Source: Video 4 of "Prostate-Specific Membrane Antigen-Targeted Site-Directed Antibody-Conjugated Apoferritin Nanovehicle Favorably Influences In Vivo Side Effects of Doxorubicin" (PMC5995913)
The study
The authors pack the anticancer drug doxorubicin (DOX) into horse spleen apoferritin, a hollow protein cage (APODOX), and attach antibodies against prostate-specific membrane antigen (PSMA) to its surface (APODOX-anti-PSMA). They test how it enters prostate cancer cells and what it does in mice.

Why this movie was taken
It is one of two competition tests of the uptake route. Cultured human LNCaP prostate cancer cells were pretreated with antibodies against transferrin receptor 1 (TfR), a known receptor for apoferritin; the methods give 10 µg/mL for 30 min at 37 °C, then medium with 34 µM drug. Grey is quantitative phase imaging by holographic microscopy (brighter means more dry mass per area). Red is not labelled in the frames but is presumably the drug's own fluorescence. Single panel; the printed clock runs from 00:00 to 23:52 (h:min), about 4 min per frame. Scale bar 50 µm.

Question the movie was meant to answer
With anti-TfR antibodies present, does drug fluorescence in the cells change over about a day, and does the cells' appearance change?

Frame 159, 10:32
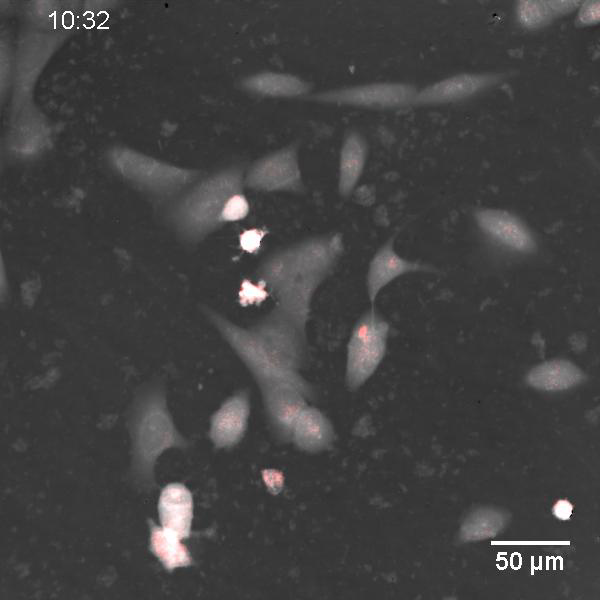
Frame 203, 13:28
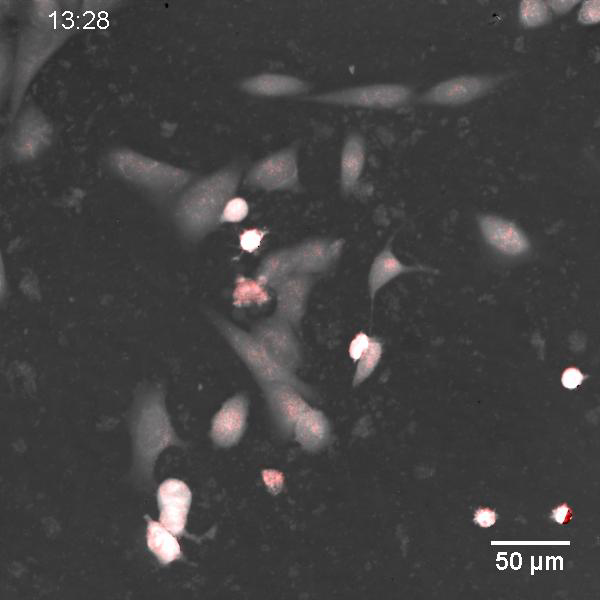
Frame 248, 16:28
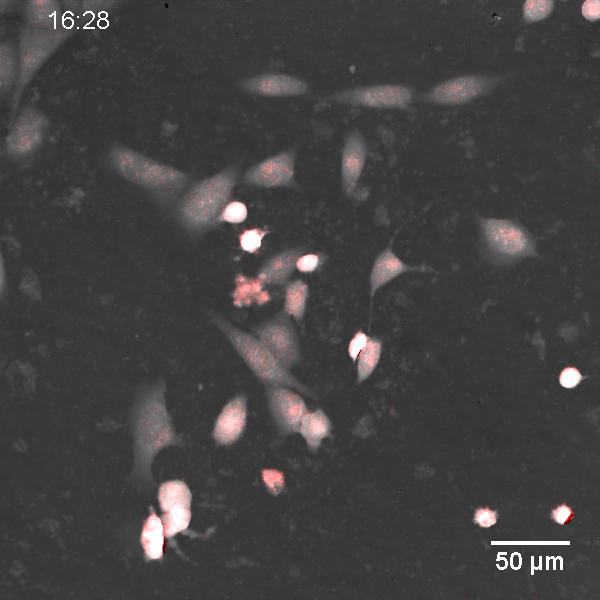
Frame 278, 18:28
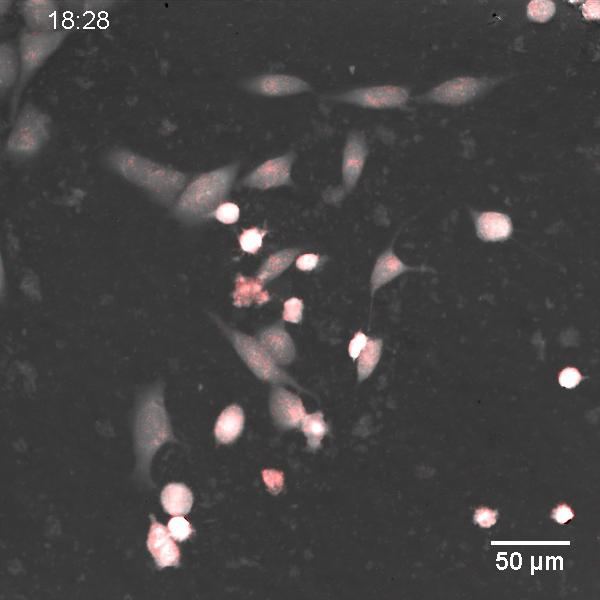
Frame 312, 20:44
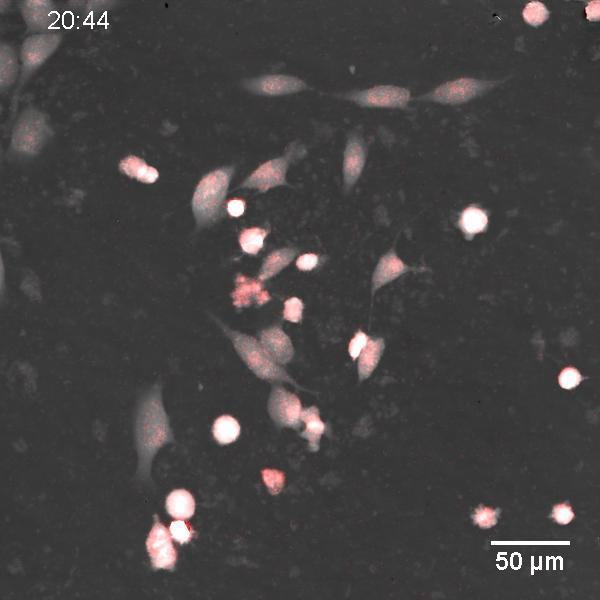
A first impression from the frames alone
Visible drug signal poorly predicts when a cell dies. Seen: the lower-right pair shows little obvious signal at 09:32 yet collapses at about 10:00 and 11:00. The triangular cell shows a clear speckled patch from about 10:12 but stays attached until about 23:00. The isolated broad cell spreads its margins while carrying signal and collapses only near 18:00. Known: doxorubicin fluorescence can be reduced on DNA binding, so visible drug may be mostly the sequestered fraction. Inference: lysosomal or caged drug may make a cell look loaded while sparing it, whereas the lethal nuclear fraction is dim. Cell-cycle stage or other differences in sensitivity would also explain the mismatch.

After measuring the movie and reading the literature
Displayed red under-reports drug in flat cells
In 25 tracked cells, how red a cell looks in this movie only weakly foretells when it collapses, and because the movie shows no red in some flat cells that are faintly red in the paper's own figure, it cannot tell whether drug-laden cells are really being spared.

The test that would settle the biology, raw fluorescence per cell with nuclear and lysosomal labels, cannot be run from these files. What follows concerns displayed red and visible collapse only.

The first reader saw cells that look drug-free collapse early while visibly red cells hang on. All five named cells behave as described. The lower-right pair collapses at 09:56 and 10:48 from red excesses of 1.3 and 2.9 grey levels, while the triangular cell is red from about frame 134 and collapses near frame 350. Across 25 cells, 21 of which collapse, red just before collapse runs from 1.3 to 49. Early red orders the collapses weakly: concordance 0.61-0.65, rho -0.33 to -0.44, with dying cells at mean rank 0.66. So displayed red is a poor predictor, though not an empty one.

Whether red drug is sequestered and harmless cannot be told. In Video 4 dying cells are slightly redder than those at risk with them. In Video 3 they are dimmer (rank 0.35, 23 events, many tied at zero), which leans the first reader's way. No label distinguishes caged, lysosomal and DNA-bound drug.

There is a simpler problem. Red follows the phase value, so thicker, denser cells look redder (0.76-0.88), and with phase held fixed red's association disappears. A simple red-to-phase ratio, however, keeps a weak association. The movie also under-reports red in some flat cells: all three upper-strip cells are faintly red at 2 h in the paper's Fig 1b(i) but show none in the movie at 02:00. That comparison is by eye, and does not cover the lower-right pair, which sits against the figure's scale bar.

Red then appears as cells round up. Summed red rises in 7 of 7 abrupt collapses here, 1.2- to 6.8-fold, and in 15 of 15 in Video 3, including 7 that had exactly none nearby, against 3 of 15 in an earlier control interval. Concentration above a display cutoff would do this, but one fixed cutoff does not fit all seven, the size of the gain does not fall steadily with prior red, and there is a transient overshoot. Real uptake or unmasking at death is therefore a live alternative.

The paper reports means and first shrinkage only. Nearest opened work, PMC7022517, already describes cells with little visible load that are dying, and PMC3445590 warns against intensity alone. What is left is a technical caution and ordinary spread in collapse time. Abrupt and gradual collapse differ in red just before the event but not at fixed earlier times, so they are not claimed as two mechanisms.

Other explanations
1. Bright drug sequestered or caged and sparing, dim nuclear drug lethal (first reader), ~15%. FOR: compact red patches persist in the triangular and lens cells (lag-10 correlation 0.79 and 0.92; includes the static mean); in Video 3 dying cells were dimmer than survivors (mean rank 0.35, SE 0.06, 23 events, one duplicated, many zero ties). AGAINST: in Video 4 the trend is the reverse (rank 0.66, 21 collapses). No label separates drug pools.
2. Intrinsic sensitivity or cell-cycle differences: very likely contribute (established knowledge); untested.
3. Uptake, membrane failure or dequenching at death adds red: ~35% as a real contributor. FOR: 7 of 7 and 15 of 15 collapses gain red and corpses keep reddening. Not separable here from a display cutoff.
4. Red tightly orders collapse: rejected, concordance 0.61-0.65.
5. Phase-unwrapping errors: account for solid red wedges on some rounded cells, not for the pre-collapse mismatch.

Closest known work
Nearest opened: PMC7022517 (passages), A549 cells with silver nanoparticles by flow cytometry: one group has few associated particles but high death-dye uptake. Same: little visible load, yet dying. Differs: particles, endpoint, released ions offered as the cause.
PMC3445590 (passages), doxorubicin lifetime imaging in HeLa: says uptake and DNA targeting are difficult to assess from intensity alone; nuclear and cytoplasmic lifetimes differ. No tracking of collapse time in the passages read.
PMC4372376 (passages), holographic plus fluorescence microscopy of cell death; instrument precedent only.
Not opened, listings only: PMC4359223, PMC5043608 (lysosomal sequestration); PMC6345847 (event-time correlations); PMC4284748 (Apodox on LNCaP).
Left as new: only the technical point that this overlay under-reports red in 3 of 3 checked flat cells.

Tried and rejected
Integrated red instead of mean: similar weak association, p 0.02-0.18. Red divided by grey: rho -0.35 to -0.44, p 0.03-0.09, so that form of thickness correction does not remove the association although the partial correlation does. Speckle as pure noise: not supported. Counting exact-zero pixels over the frame as proof of a floor: withdrawn, since background and colour compression also give zeros. First Video 3 sums used wrongly matched positions; discarded and rerun in a check. Those Video 3 discs are fixed and lie in crowded areas, so phase in them is not conserved and no floor value was derived. Video 5 rank 0.80 discarded (drift, duplicates).

